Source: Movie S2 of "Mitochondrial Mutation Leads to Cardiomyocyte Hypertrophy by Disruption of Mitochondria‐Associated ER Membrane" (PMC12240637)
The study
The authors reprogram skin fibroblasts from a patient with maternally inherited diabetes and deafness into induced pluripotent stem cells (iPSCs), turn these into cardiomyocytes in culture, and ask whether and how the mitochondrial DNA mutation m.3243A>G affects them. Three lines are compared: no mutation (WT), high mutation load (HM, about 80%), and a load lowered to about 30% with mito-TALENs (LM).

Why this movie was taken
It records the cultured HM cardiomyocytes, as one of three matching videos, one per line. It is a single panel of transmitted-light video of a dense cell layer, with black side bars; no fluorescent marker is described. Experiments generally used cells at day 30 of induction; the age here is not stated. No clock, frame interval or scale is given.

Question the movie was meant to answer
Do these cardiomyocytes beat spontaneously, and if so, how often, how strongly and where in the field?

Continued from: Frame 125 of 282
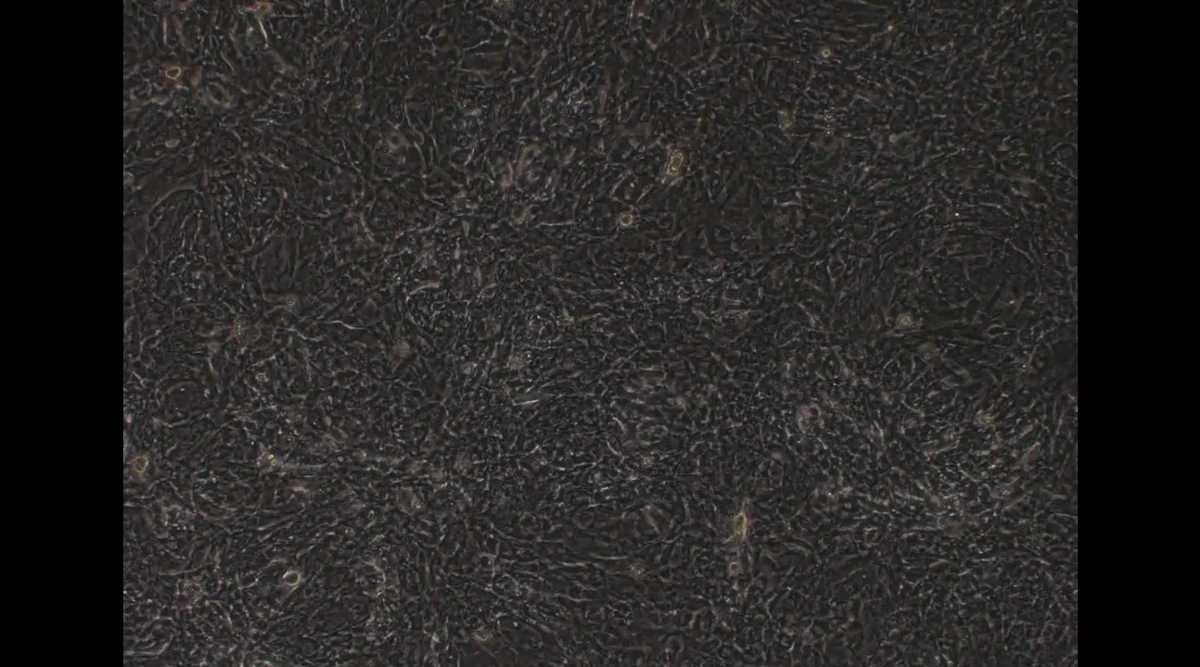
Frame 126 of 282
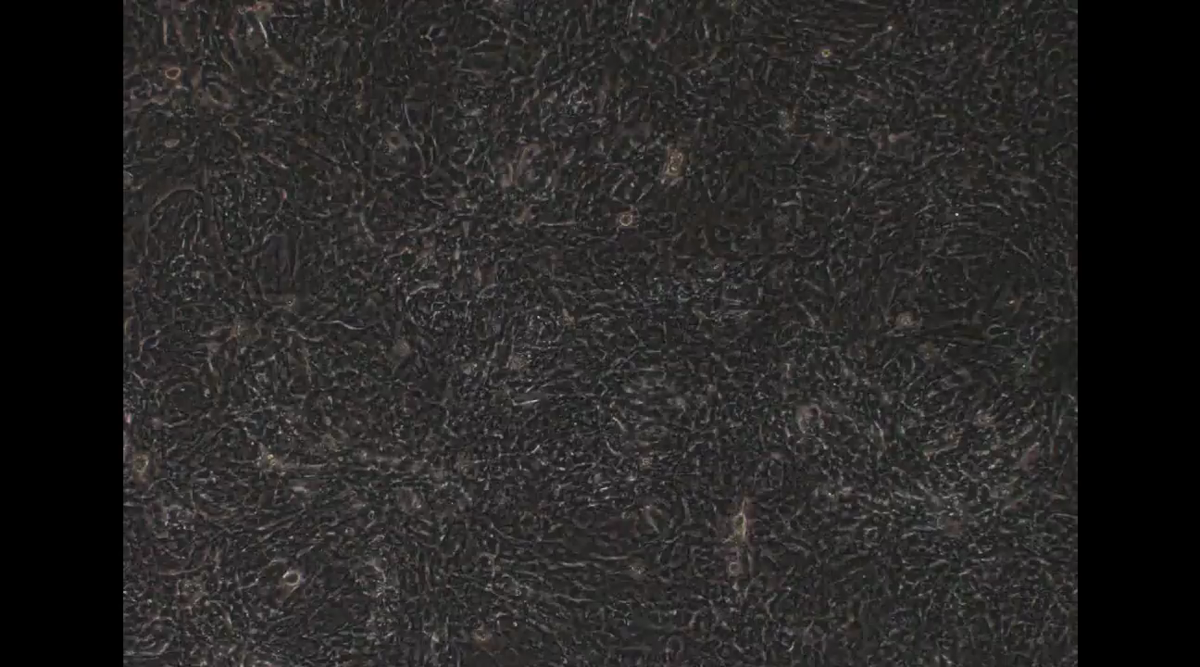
The cardiomyocytes start their fourth beat. In this one frame, borders jump toward the central focus by about two-thirds of a full contraction, while the dense refractile patch on the far side of the spindle-shaped cell has covered only about a third. The field-wide change in texture is partly a video refresh, but refresh alone would not pull opposite sides of each focus inward in the pattern of the earlier beats.

The jump is too abrupt to give a contraction speed, because encoding probably withheld the first few frames of movement and then showed them at once. The unequal progress still carries biology: the central cells are ahead, as before, which fits a beat reaching that area first or developing force there sooner.

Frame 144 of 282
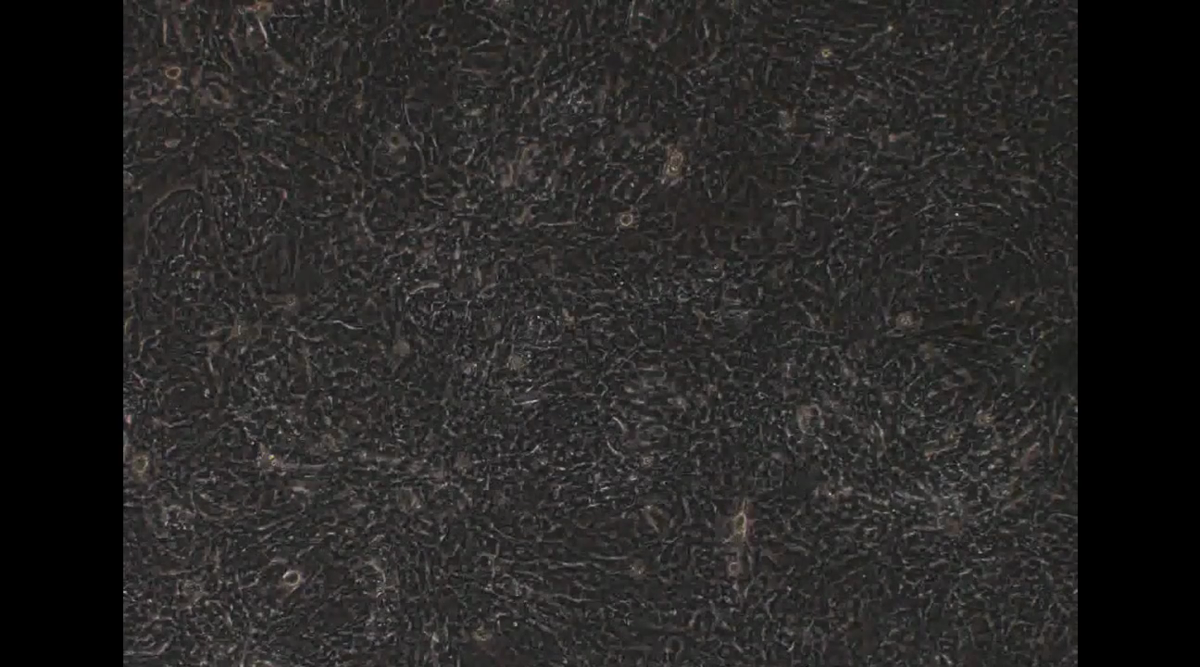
The cardiomyocytes pass through the peak of their fourth beat near frame 134 and are most of the way through relaxation at frame 144. The central focus and the cells in the left part of the sheet have largely recoiled. The dense refractile patch kept shortening after frame 126, reached its peak later, and is still partly contracted at the end.

Comparing only the first and last frames would hide much of this in the far patch, because it is caught once on the way up and once on the way down. The lag of several frames, roughly 0.1 to 0.2 seconds at ordinary video rate, may reflect slow conduction, a longer delay between excitation and force, or mechanical pulling by the earlier region. In other iPSC-derived sheets, the order of contraction does not always follow the order of electrical excitation (PMC7511828).

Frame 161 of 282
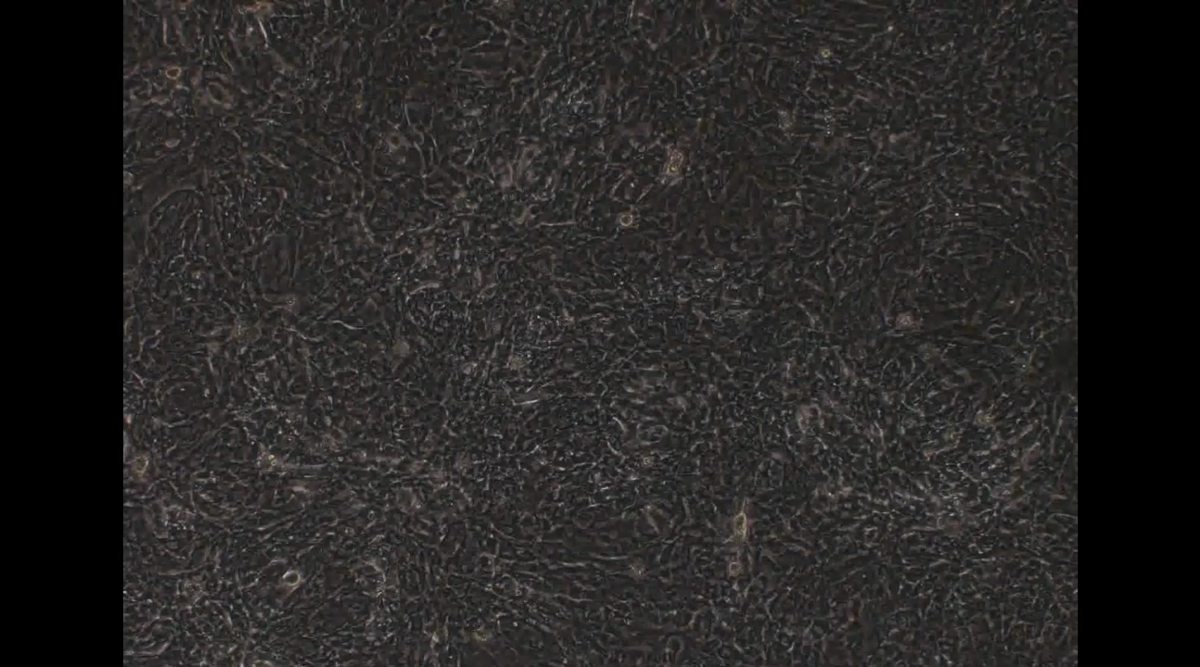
The cardiomyocytes complete their fourth relaxation and settle into diastole. Over the first several frames the late-relaxing dense refractile patch releases its remaining shortening, and the central focus finishes a small recoil. From about frame 150 borders stay almost in place.

The sheet relaxes without leaving a residual pull, so tension is not accumulating from beat to beat. The visible motion probably understates the force, since cells gripping a stiff dish and braced by equally active neighbours contract almost isometrically. Border movement therefore reports timing better than strength.

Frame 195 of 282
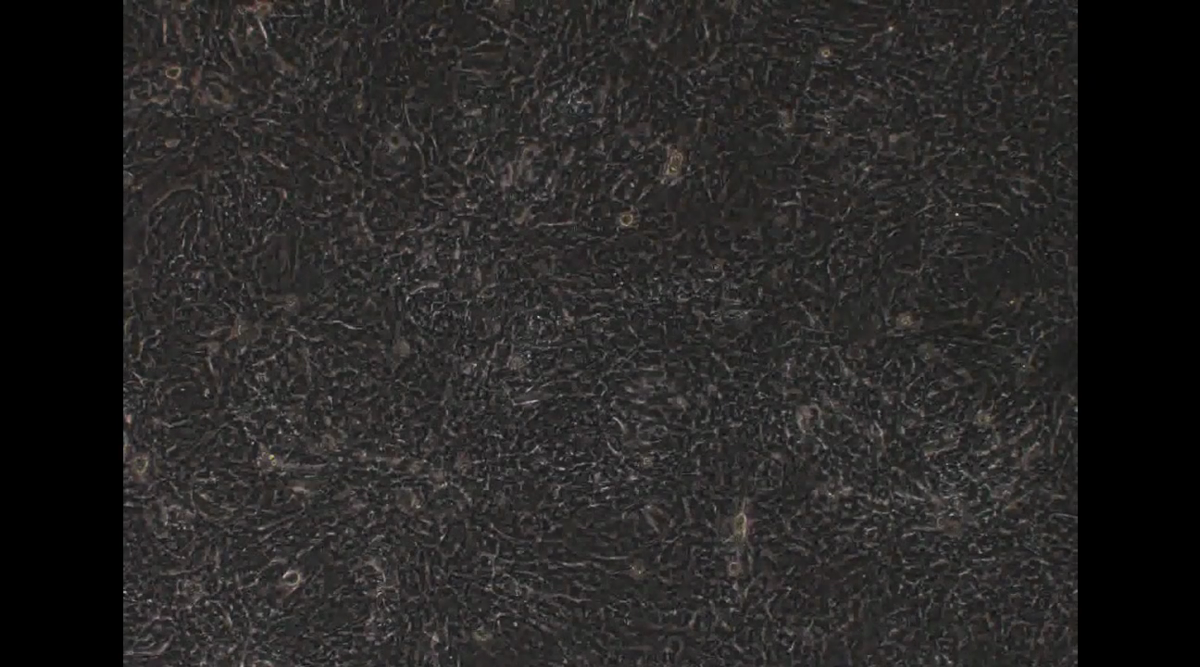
The cardiomyocytes complete a fifth beat within this interval, so the first and last frames look alike because both fall at rest. The central focus and the left part of the sheet begin to move at about frame 164, and the dense refractile patch follows by about five frames. The pull peaks near frame 172, the sheet is half relaxed by about frame 179, and the cells are almost back in their resting positions by frame 195.

The contraction reaches all the earlier foci, and its order gives evidence of spread from the central and left areas toward the far patch. That could be a wave from a pacemaker on that side or beyond the field. Border motion alone cannot separate conduction of excitation from local delays in calcium release and force.

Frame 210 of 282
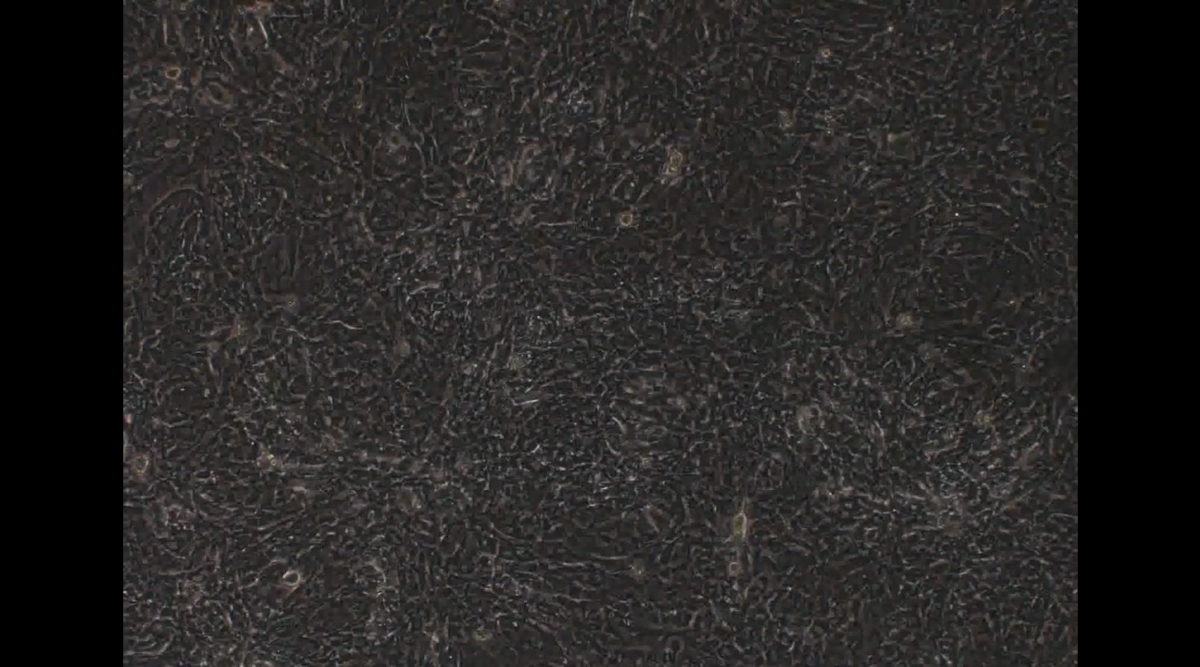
The cardiomyocytes rest until about frame 204 and then contract a sixth time, close to peak at frame 210. Borders on both sides of the central focus and of the dense refractile patch are again drawn inward, with about the same excursion as before. The lower rounded body in the left part of the sheet stays in place, and the spindle-shaped cell shifts slightly with its neighbours.

The central focus again leads by a few frames. Constant direction, size and order over six beats suggest a stable pacemaker and stable coupling rather than clusters firing independently. No failed or extra beat appears here.

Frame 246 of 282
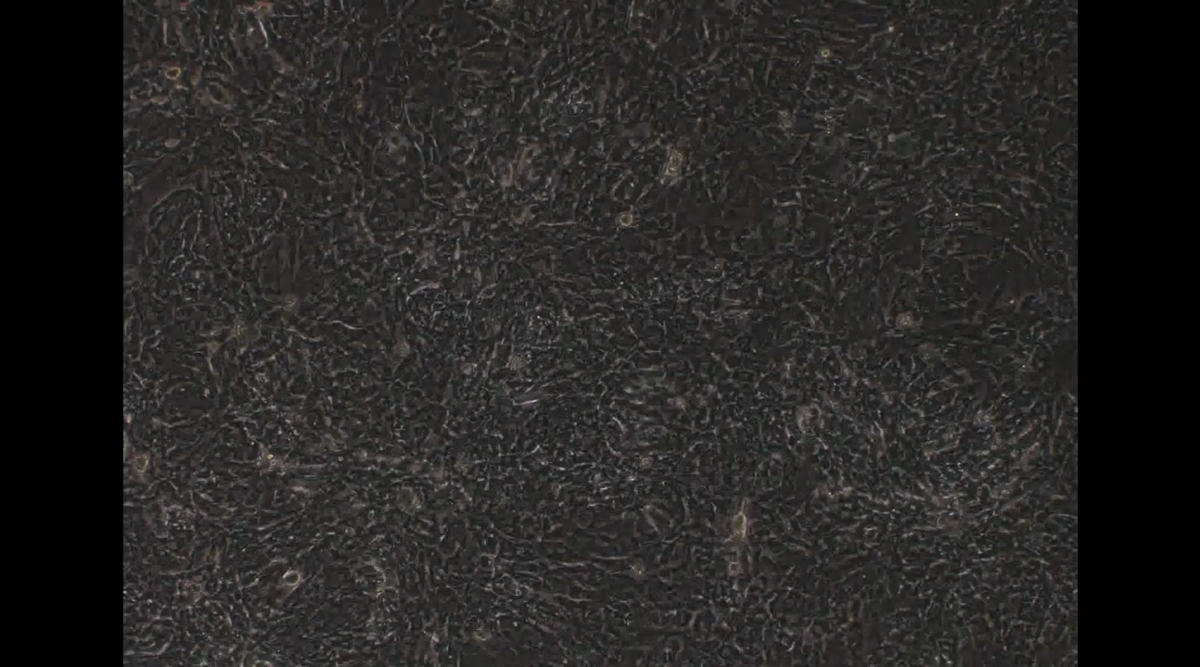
The cardiomyocytes relax from their sixth beat, rest, and start a seventh, so this interval begins and ends in contraction. Borders hold their inward position until about frame 214, recoil to half by about frame 219, and stay close to rest until the next pull becomes conspicuous at frame 246. The last jump coincides with a video refresh, which may conceal the first frames of movement, but both foci move inward in the usual pattern.

All the visibly active patches join each beat, some strongly and some weakly, and none follows a rhythm of its own. If mutation load differs from cell to cell, it does not produce a visible mosaic of independent rhythms here, perhaps because coupling lets the leading cells drive the others. Local differences in motion could instead come from cell density, anchorage or the number of contractile cells.

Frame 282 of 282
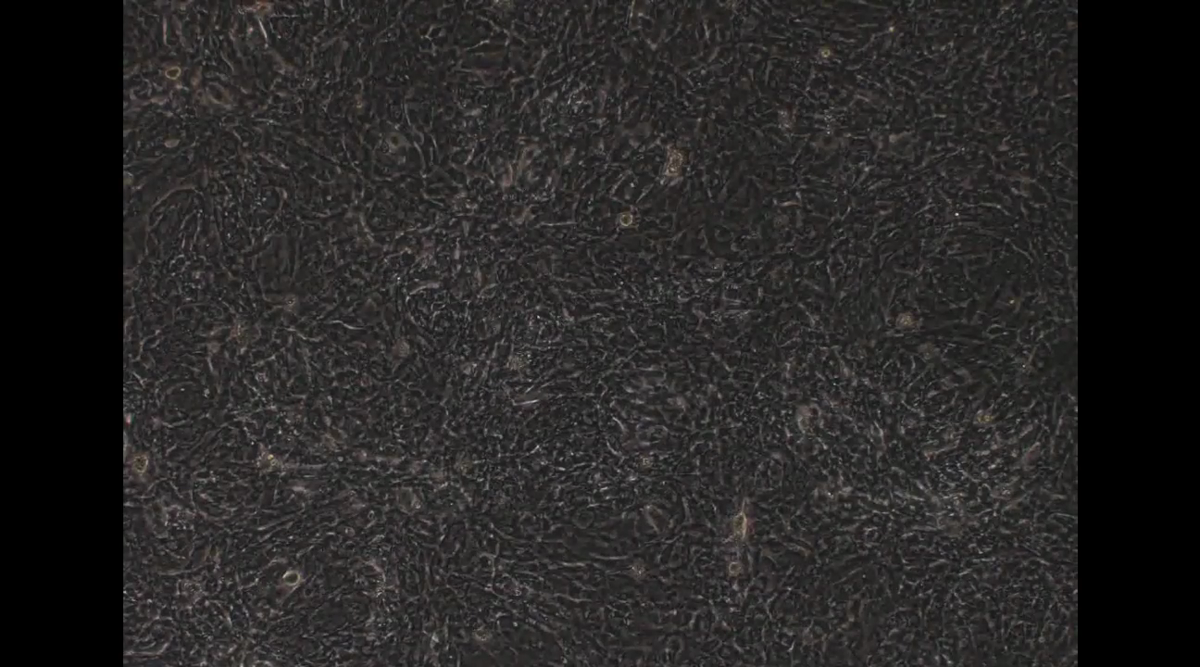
The cardiomyocytes finish their seventh beat and probably start an eighth in the last frame. The pull peaks near frame 252, is half released by about frame 258, and gives way to rest by about frame 270. At frame 282 borders near the central focus and in the left part of the sheet shift inward again while the dense refractile patch stays still, which fits the usual order of onset. One frame is too little to be certain.

Beat starts are 36 to 41 frames apart, about 39 on average. At 25 to 30 frames per second and real-time playback, that is roughly 39 to 46 beats per minute. The sheet therefore beats spontaneously and regularly, with small local movements of similar size each time. If these are the HM cells, high mutation load has not abolished pacemaking, coupling or relaxation. In other work, iPSC-derived cardiomyocytes with high m.3243A>G load also contracted spontaneously, while ATP and calcium effects differed between patients (PMC9406376).

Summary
The cardiomyocytes beat spontaneously and regularly, as one coordinated sheet. In such cells membrane depolarisation admits calcium, which triggers release from the sarcoplasmic reticulum and lets myosin pull on actin; gap junctions spread excitation, and ATP-driven pumps clear calcium for relaxation. The movie shows the mechanical result, not calcium, voltage or ATP.

Seven complete beats peak near frames 17, 57, 96, 134, 173, 214 and 252, and an eighth probably starts at frame 282. In each, borders are drawn inward toward several foci, most clearly one next to the upright spindle-shaped cell and one in the dense refractile patch on its far side, and then recoil to the same rest positions. The movement is small: at most about 0.1% of the field's width, with local shortening of roughly 1 to 2% across the main foci. Texture also softens and sharpens in place from compression, but that has no shared direction. Nothing suggests contracture or progressive failure over the movie.

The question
Largely answered for this field. Yes, the cells beat. Beat starts are 36 to 41 frames apart, mean about 39, which gives roughly 39 to 46 per minute if playback is real time at 25 to 30 frames per second. Half-maximal contraction lasts about 12 frames, close to a third of the cycle. Beats repeat at similar size; encoding blurs their timing by a few frames, so small irregularities cannot be judged. Strong motion is concentrated at the central focus and the dense refractile patch, with weaker motion in upper and left areas and almost none at the lower rounded body in the left part of the sheet. Absolute force cannot be measured, because cells on a stiff dish contract nearly isometrically. Frame rate, scale and line identity remain unconfirmed.

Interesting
First, the companion videos beat too. Counted in frames, the WT sheet has a period of about 20, the LM sheet about 36, and this one about 39. If all three were recorded and played at the same rate, this sheet beats at about half the WT rate and only slightly slower than LM. Its local movement is about as large as in the WT video, and LM moves far more, so the videos do not show pull falling steadily with mutation load. Confidence is low because there is one field per line and no common scale. Many fields at controlled temperature and known frame rate, with pacing, would test whether the load changes rate, force or neither.

Second, the central and left areas usually lead the dense refractile patch by about 2 to 5 frames, in contraction and in relaxation. The order recurs wherever a video refresh does not merge the onsets. It could reflect a pacemaker on that side, slow conduction, or a longer local delay between excitation and force; in other iPSC-derived sheets contraction order need not follow electrical order (PMC7511828). Voltage and calcium mapping with motion tracking would separate these.

Third, cells converge on fixed foci while some areas barely move. Foci may hold more or better aligned cardiomyocytes, with passive or non-muscle cells stretched between them, or force may be balanced in the still areas. The pattern is clear, its cause unknown. Staining the same field for troponin T, vimentin and connexin 43, with local mtDNA genotyping, would test whether cell type, coupling or mutation load sets it. The shared rhythm across patches means that any cell-to-cell differences in load do not show as separate rhythms.

